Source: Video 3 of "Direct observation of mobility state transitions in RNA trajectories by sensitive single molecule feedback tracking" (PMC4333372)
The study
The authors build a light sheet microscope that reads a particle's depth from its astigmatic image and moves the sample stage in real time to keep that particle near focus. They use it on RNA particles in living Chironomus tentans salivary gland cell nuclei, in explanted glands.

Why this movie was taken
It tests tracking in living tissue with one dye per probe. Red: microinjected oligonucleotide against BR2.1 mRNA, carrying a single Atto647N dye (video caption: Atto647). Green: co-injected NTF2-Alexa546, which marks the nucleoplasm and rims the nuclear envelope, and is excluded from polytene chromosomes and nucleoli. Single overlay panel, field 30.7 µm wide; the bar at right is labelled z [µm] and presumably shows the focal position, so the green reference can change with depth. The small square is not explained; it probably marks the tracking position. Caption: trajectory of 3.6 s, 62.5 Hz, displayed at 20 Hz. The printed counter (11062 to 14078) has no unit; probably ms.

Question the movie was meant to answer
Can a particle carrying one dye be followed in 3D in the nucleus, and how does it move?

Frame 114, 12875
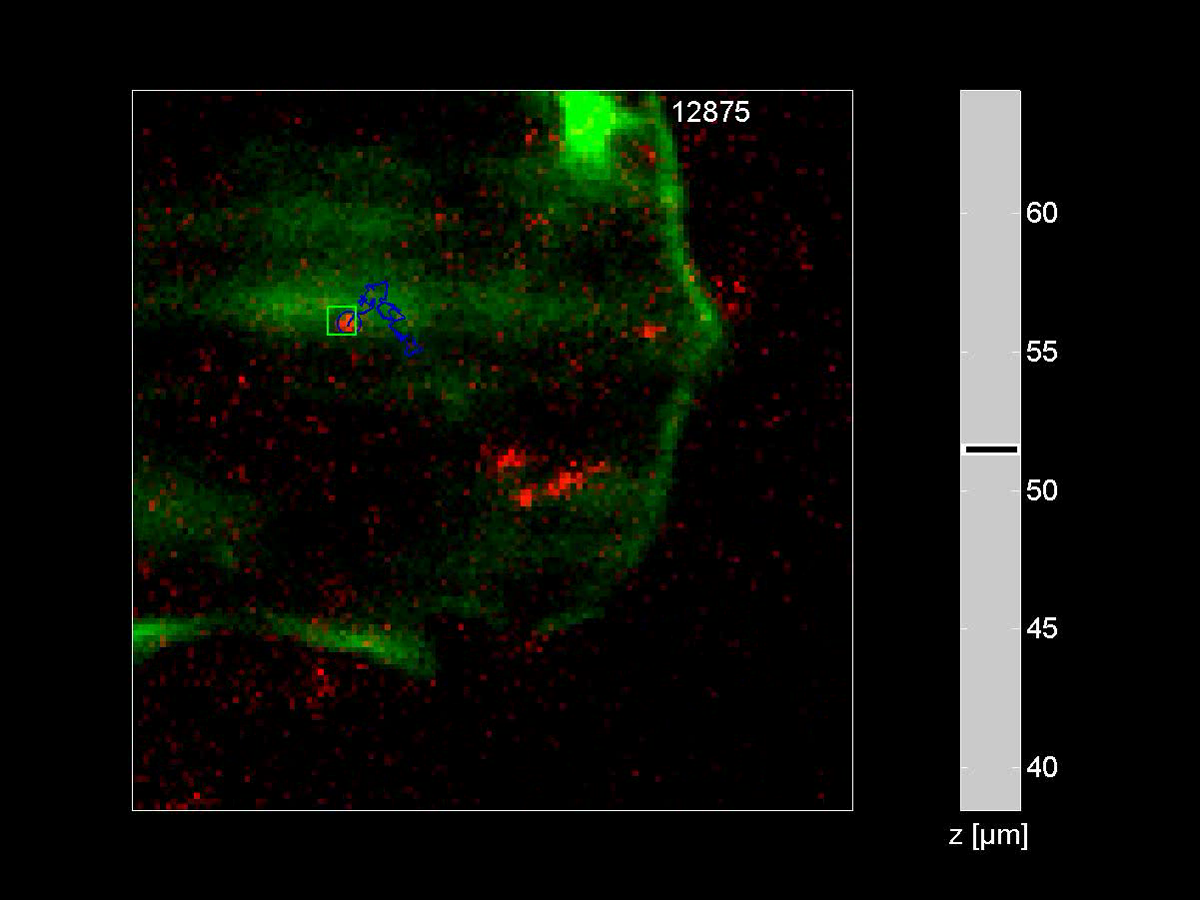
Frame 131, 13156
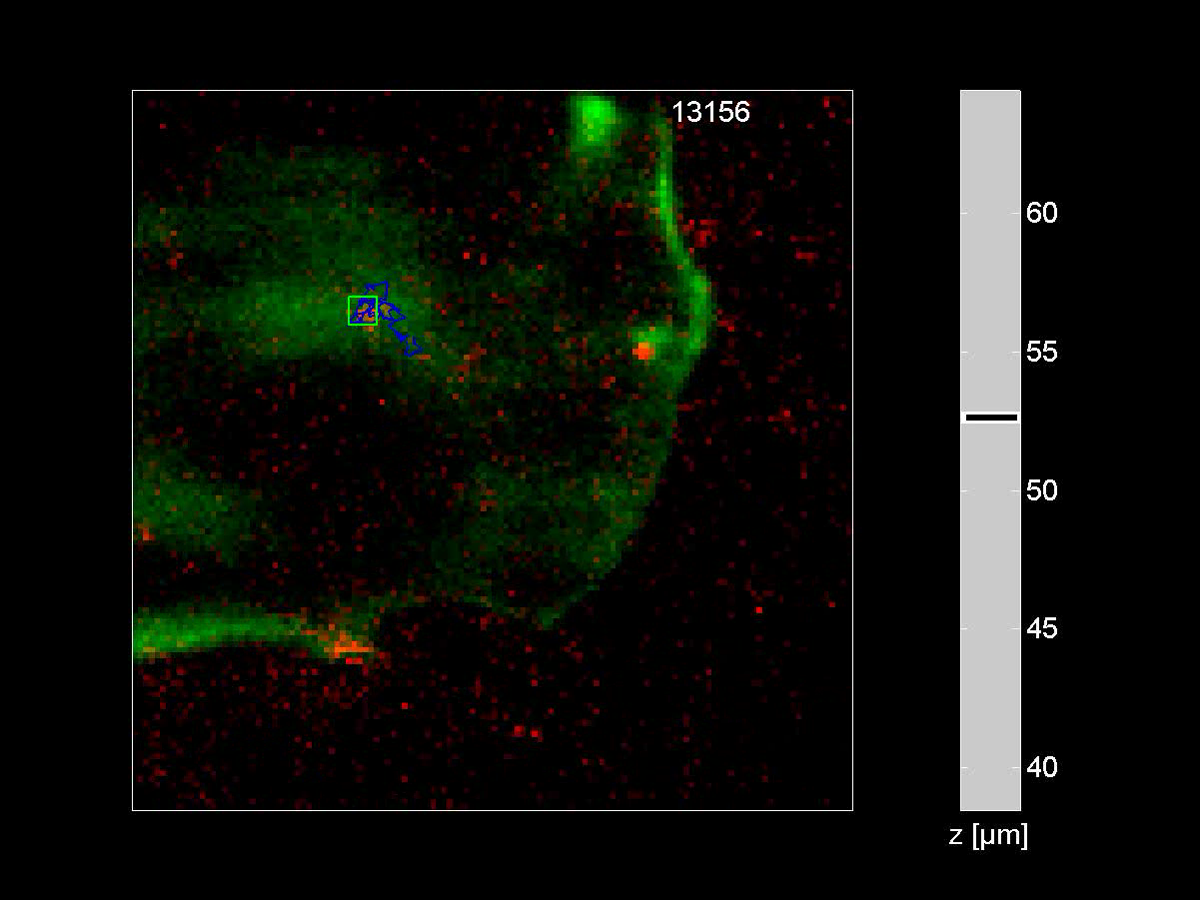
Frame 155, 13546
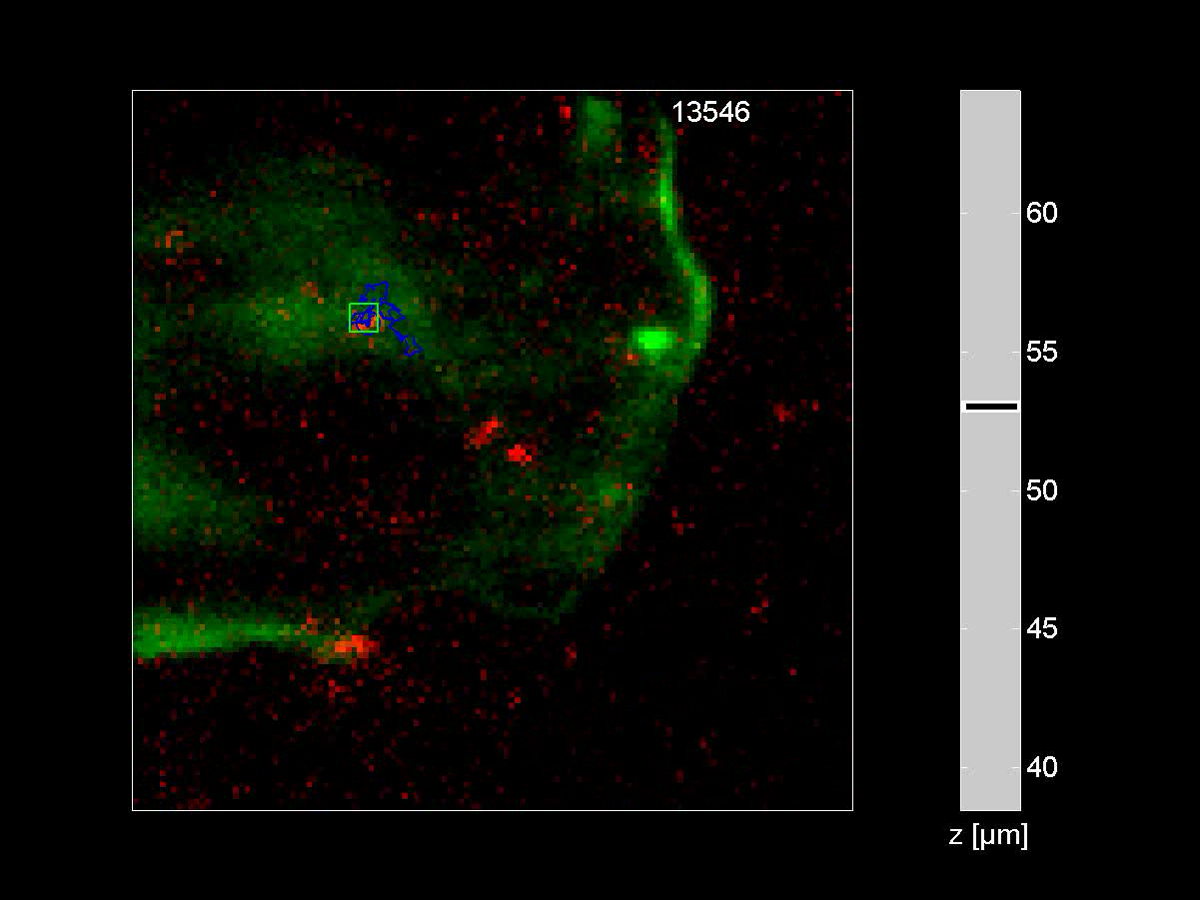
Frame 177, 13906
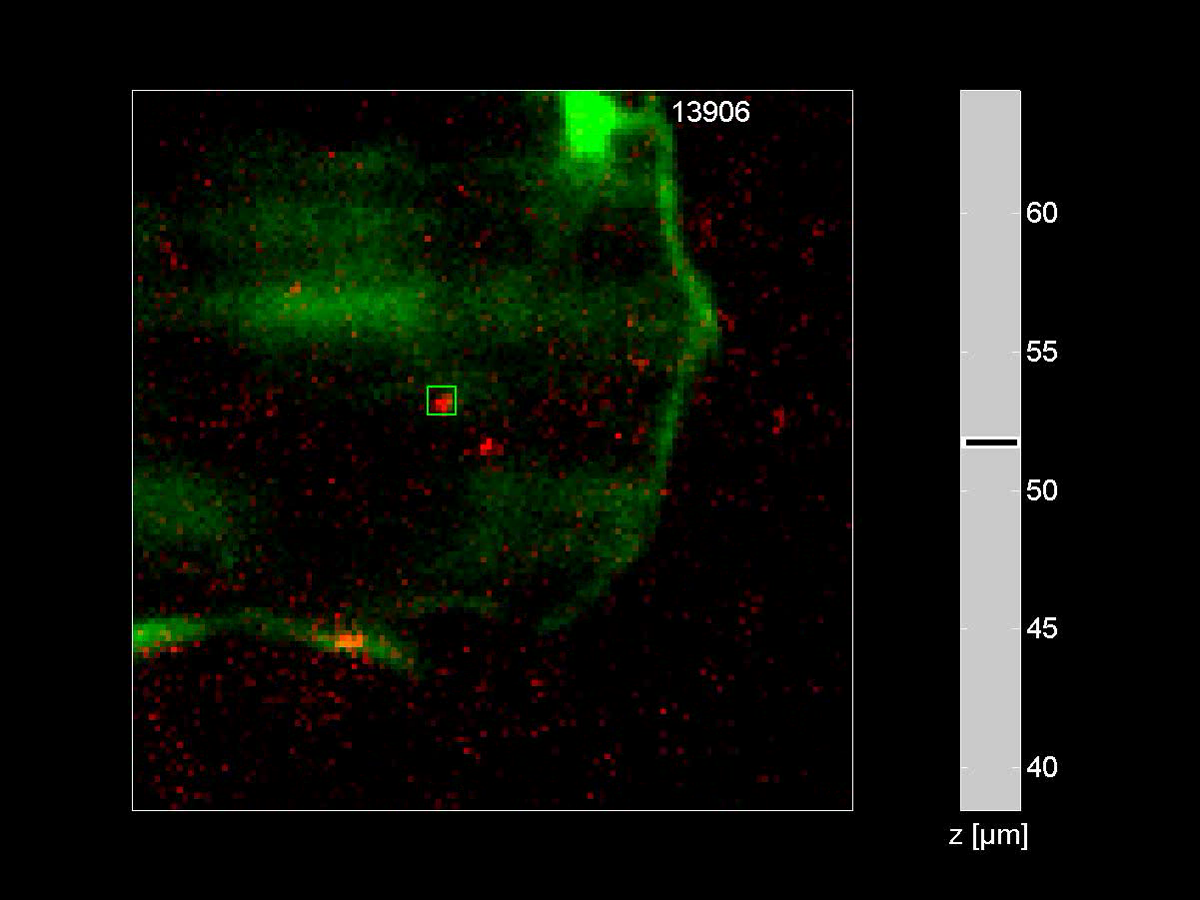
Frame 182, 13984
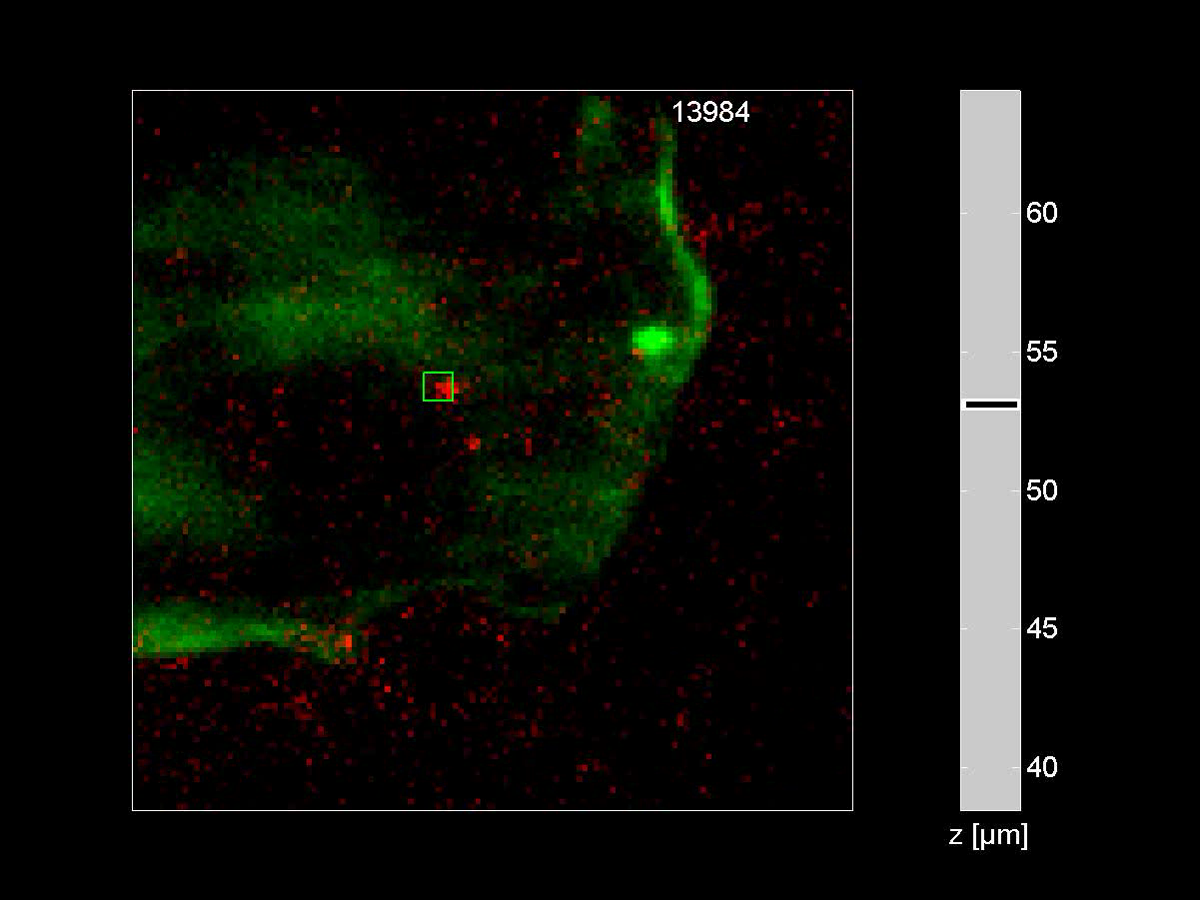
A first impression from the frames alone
Tracked particle changes from free-like wandering to a near-stationary state inside open nucleoplasm. Seen: until about 12875 the particle wanders at a sideways rate near 1 µm²/s. It then stays within about 0.6 µm sideways for roughly 750 ms, with two nearly still phases, before vanishing. The hold lies in the densest NTF2 region of the reference, not visibly against an NTF2-poor territory. Known: earlier work on Balbiani ring mRNPs reported a slow fraction near 0.08 µm²/s. Inference: transient binding or caging by something unlabelled in the interchromatin space. A change of state within one trajectory says more than a mixture of fractions, but this is one track.

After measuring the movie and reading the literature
Messenger RNA particle slows sideways before it vanishes
Inside a living fly salivary-gland nucleus, one tracked messenger RNA particle (1 of 1 in this movie) moved about four times more slowly sideways for its last three quarters of a second; whether it also slowed in depth is unclear, and the source paper already describes such slow phases for the same kind of particle.

The first reader noticed an mRNA particle that wandered through open nucleoplasm, then seemed to change state and settle before disappearing. This is one event in one track. The sideways part is real. After correcting for repeated and dropped movie frames and localising the particle from both overlay ring and red spot, the lateral diffusion coefficient falls from about 1.2 to 0.28 um2/s. Over its last 0.78 s the particle spreads only 0.28-0.29 um; all 38 earlier overlapping windows spread at least 0.63 um. Shuffled jumps almost never give so strong a change-point. Against this, the stricter run-length test is borderline, the two position measures place the change 0.3 s apart, and a slow single-rate walker produces so compact a window in 10-16% of simulations.

'Near-stationary' is too strong. A coefficient of 0.28 is slow diffusion, and the sideways view hides depth. The stage that follows the particle still travelled 1.5-2.2 um during the hold. Its apparent axial motion fell nearly threefold at short lags but little at longer ones, and tracking noise is large: even during true rRNA binding in Video 7 the stage spread 0.23-0.31 um, against 0.44 um here. So full immobilisation is unlikely, weak interaction or caging is possible, and mainly axial motion is not excluded. Spot shape could not settle it. The hold is not in specially NTF2-dense nucleoplasm.

A fixed background spot is unlikely: the site was dark beforehand and nearly dark afterwards. Handover to another moving particle at the 0.4 um jump near 12890 is not excluded, though brightness continues unchanged.

Biologically this is ordinary for the system. The source paper's central result is that Balbiani ring mRNPs show phases of reduced mobility within single trajectories, seven of eight in nucleoplasm in its Fig. 4, attributed to transient interactions with fibrogranular clusters. Its fractions of 0.26 and 1.37 um2/s are close to the rates here. It also screens out lateral confinements that merely reflect axial motion, a check this track does not clearly pass. The earlier slow fraction of 0.08 um2/s, cited by the first reader, is not a match.

What is left as new is only that this demonstration track contains such a phase. It recurred in 1 of 3 movies opened, for rRNA; Video 4 had 0 of 71 windows as tight, with limited sensitivity, and Video 6 could not be measured. One event ending in signal loss gives neither a dwell time nor a cause. Original 3D coordinates would settle whether depth motion also slowed.

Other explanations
1. Predominantly axial motion, or lateral confinement in a narrow passage, without binding: about 0.15. For: axial/lateral spread 1.5, exceeded by isotropic diffusion in about 6% of simulations; six earlier windows 0.7-1.0; Video 7 maximum 1.42 in 11 windows. Against: short-lag axial motion fell too, and 6% is not significant.
2. Chance slow run of a single-rate walker: about 0.1. For: 10-16% any-window rate at D 0.6; run-length p only 0.02-0.05. Against: change-point p 0.0002 or lower.
3. Handover to another particle near 12890: about 0.1. For: a jump of about 0.4 um coincides with the centroid change-point. Against: spot brightness 91 before and 85 after; I saw no second spot in frames 110-120. Not excluded.
4. Fixed background spot: under 0.03. The site was dark in frames 1-15 (4 against surround 6), though at another focal depth; after frame 162 it is near background in most frames, with brief values of 23-25 in two.
5. Timing, localisation or trail artefact: under 0.05. Dropped frames were corrected; both position measures show the fall, though the older trail covers the spot in the hold.
6. NTF2 density as cause: not supported.
The loss at frames 162-164 (107-126 to 42 to 7) fits bleaching or departure and says nothing about the hold.

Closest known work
Nearest, opened: PMC4333372 (the source). Same target RNA, nucleus and kind of within-track slow phase in nucleoplasm, with a formal test; differs in using three-dye probes and other tracks. Left as new: only that this one-dye example track contains such a phase. Its length cannot be compared fairly, because the paper's dwells are threshold runs; my own runs last 0.17-0.58 s at the thresholds giving p 0.003-0.011 (ring).
PMC2909143 (Ritter 2010, opened in passages): BR mRNPs in these nuclei at 2.0, 0.5 and 0.08 um2/s; inert 500 kDa dextran at 2.3 and 0.5. Only 0.08 was read as interaction; the hold at 0.28 is over three times faster, so not that bound fraction.
PMC5501912 (opened at matching passages): reference list names Siebrasse 2008 and Veith 2010 on discontinuous BR mRNP movement and cluster binding; neither opened, titles only.
PMC535927 (search only, not opened): nuclear microspheres move along chromatin-poor tracks.

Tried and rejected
Green-box positions as the track: offset from the spot, used only as seeds. A first ring fit locked onto the old trail in several frames; replaced by trail masking. Spot shape as an independent depth measure: no correlation with the next stage step (rho 0.13, p 0.16; hold 0.01), so it cannot verify depth. Apparent residual signal at the hold after loss: the wide mask probably caught the red search box; a tighter mask is near background in most frames. Video 4 z bar: read failed, values not used. Video 6 box: failed. No tool calls remained to repeat these or run a further test. Corrected on review: my earlier wording that axial motion did not slow (it fell at short lags) and that this dwell is longer than the paper's (not comparable).

